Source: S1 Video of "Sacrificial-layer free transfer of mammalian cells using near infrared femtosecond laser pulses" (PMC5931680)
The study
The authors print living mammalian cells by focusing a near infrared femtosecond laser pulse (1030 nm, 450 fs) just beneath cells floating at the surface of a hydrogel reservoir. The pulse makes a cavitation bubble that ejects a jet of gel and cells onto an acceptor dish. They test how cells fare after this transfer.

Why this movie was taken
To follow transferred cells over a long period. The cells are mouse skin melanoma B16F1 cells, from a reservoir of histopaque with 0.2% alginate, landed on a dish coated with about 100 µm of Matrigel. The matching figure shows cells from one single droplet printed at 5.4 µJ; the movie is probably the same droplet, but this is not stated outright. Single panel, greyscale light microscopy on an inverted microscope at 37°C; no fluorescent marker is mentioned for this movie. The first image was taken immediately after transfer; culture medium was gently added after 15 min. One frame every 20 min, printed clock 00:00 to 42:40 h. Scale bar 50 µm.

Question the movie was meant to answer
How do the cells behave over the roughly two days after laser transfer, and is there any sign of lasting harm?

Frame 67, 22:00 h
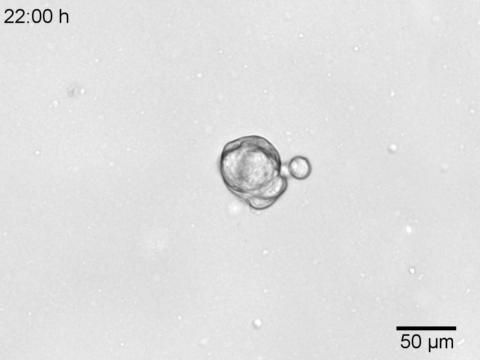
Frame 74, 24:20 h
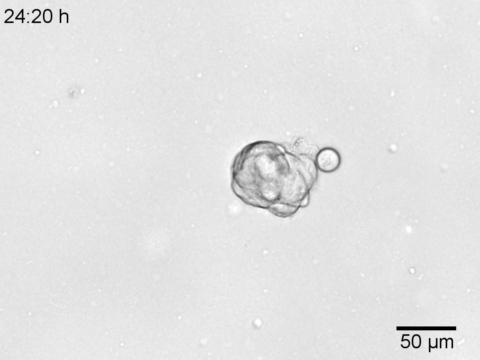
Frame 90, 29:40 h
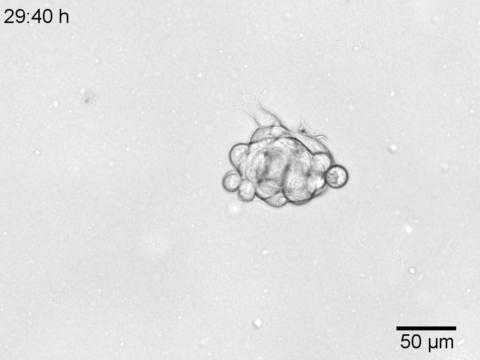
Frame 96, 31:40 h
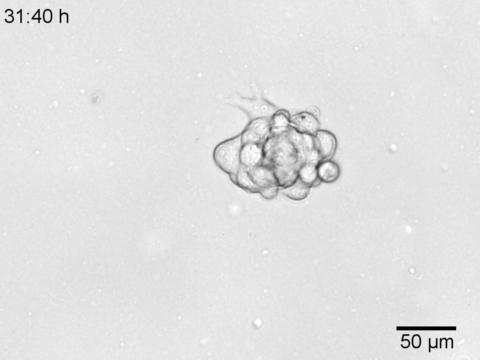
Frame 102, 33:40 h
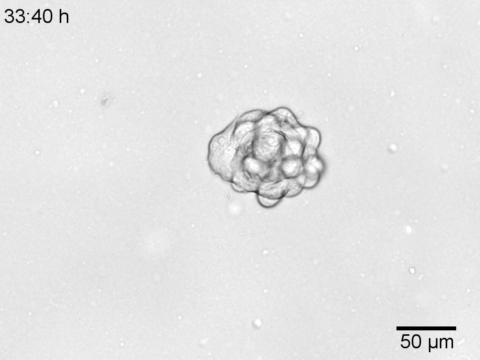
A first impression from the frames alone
Compact spheroid abruptly becomes a loose, grape-like mass, expanding faster than proliferation alone could explain. Seen: the outline goes from about 52 x 55 µm (16:40) to 64 x 72 µm (24:20), then 107 x 77 µm (31:40). After that it changes much less, reaching 111 x 90 µm at 42:40. Inference: the projected area nearly doubles in about 7 h. At constant shape this would need roughly 2.4 times the volume, far too fast for a line whose relatives double in about 17-24 h. The 24:20-31:40 burst is therefore mainly a change of organisation: loss of compaction, flattening or unjamming, with growth added. Known: balance between cell-cell cohesion, cortical tension and matrix adhesion sets whether aggregates compact or spread, and weakly cohesive tumour lines form grape-like colonies in 3D matrix. The unusual part is the re-entrant order in one droplet: dispersed, compact, then loose, without visible dispersal.

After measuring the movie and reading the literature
Compact cell ball spreads into lumpy cluster
In one printed droplet, melanoma cells gathered into a tight ball and then, from about 17 to 31 hours, the ball widened and turned lumpy faster than cell division should allow, so it probably also flattened or loosened.

This rests on one cluster in one movie. Z-stacks, nuclear counts and an unprinted control would decide it and do not exist here; height and volume were not measured.

Seventeen surviving melanoma cells gather into one cluster by about 9 h. The finding says the resulting ball later turns abruptly into a grape-like mass, faster than division permits. The change is real, but not abrupt. Area falls from 3801 µm² at 9:20 to about 2650 at 15-17 h, then climbs to 6235 at 31:40 and 7833 at 42:40. Fast growth starts at 16-17.5 h and slows at 31 h, so spreading begins about seven hours before the claimed burst. Within the claimed window area rises 1.43-1.46-fold at four of four thresholds, not twofold. The outline does become lumpier.

The baseline contains an artefact. At 14:20-17:20 the ball looks dark and haloed because the focal plane shifted relative to the sample: a separate particle and scraps sharpen in the same frames. Frames either side still show a ball about 60 µm across, and the growth phase survives removal of the blurred frames.

Does growth suffice? At constant shape, 20-31.7 h would need a volume doubling every 7 h, against 15 or 22 h in the paper. Compared with the starting cells, the sphere-equivalent matches a 15 h doubling at 17 h but is twice too large at 31.7 h. I put a change of shape or packing, added to growth, at about 80%. Against it, the whole span from 9 to 43 h gives an ordinary 21 h, growth after 31.7 h gives about 22 h, and the sphere measure already overshoots at 9.3 h.

How it happens is less certain. A core 41-49 µm wide is found in seven of seven sampled frames from 19 to 25 h, with lobes outside it, but in only two of seventeen later frames. Rim spreading may begin the change and general loosening may follow. Adhesion, unjamming and laser effects are untested.

The paper's Fig 4 shows this droplet, ball and lumps included, but the text describes only clustering and proliferation, with 15 ± 2 h from cluster volume. Here a constant-shape estimate runs from 21 to 13 h depending on the start time, so such figures are fragile.

The kind of behaviour is known. Melanoma cells in Matrigel coalesce into flat, amorphous, restless aggregates (PMC5338862), and B16F1 spheroids over Matrigel put out satellites (PMC4110033). What is left is one timed curve and a caution.

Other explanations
1. Proliferation alone, about 0.1. For: endpoints give 21 h (from 9.3 h) or 14.9 h (from 12 h). Against: the 7-9 h equivalent at 20-31.7 h, and the preceding fall in area. A synchronous wave of division was not tested, because cells could not be counted.
2. Whole-mass loosening (the reader's loss of compaction or unjamming), about 0.35 as the main mode; it may follow rim spreading. For: lumpy outline, no traceable core after about 25 h. Against: early lobes form outside an intact ring (7 of 7 frames). Cell rearrangement was not tracked, so unjamming is untested.
3. Focus artefact, about 0.05 for the size change. It does explain the dark, haloed look at 14:20-17:20. The rise survives leaving out frames 44-58 and changing the threshold. A changed plane may still alter which rim cells are seen.
4. Laser injury, swelling or shedding, about 0.03. One attached round cell turns granular late; no viability stain or control in this movie.

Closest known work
Nearest: PMC5338862 (opened). Human melanoma cells in 3D Matrigel coalesce and end as fenestrated, amorphous, relatively flat, shape-changing aggregates. Same: coalescence, then an irregular mass without dispersal. Differs: human cells embedded in gel; no compact-ball stage followed by timed spreading in the passages read.
PMC4110033 (opened): B16F1 stay compact in collagen; over a Matrigel base layer they form spheroids with satellites of invadopodia. Same line; no time course of size in the passages read.
PMC13768457 (opened): peripheral MDA-MB-231 aggregates go from dispersed to compact to protruding in basement membrane extract. Same order; different cells and setup.
PMC12442610 (opened): breast spheroids spread on matrix by active wetting, a stiff core limiting spreading. Similar kind of process; mechanism not tested here.
PMC5931680: source, see above.
Left as new: only the timed size curve of one small B16F1 cluster, and the caution about its doubling time.

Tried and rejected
- Physical lift-off of the ball at 14-18 h: suggested by background specks staying sharp. Dropped: those specks are absent in frame 1 and then do not move and ignore focus, so they are probably optical dirt, while a sample particle and scraps change focus with the ball. A gel movement is not fully excluded.
- A core persisting to 28 h or later: my first reading by eye. Not supported after 25.3 h by the ring search, so narrowed.
- Phase-correlation drift returned zero everywhere, locked to fixed marks; not used.
- First loose segmentation included halo. Automatic starting-cell sizes merged cells and were inflated; replaced by rings on 17 hand-seeded cells.
- Counting cells in the late cluster: not attempted, cells overlap.

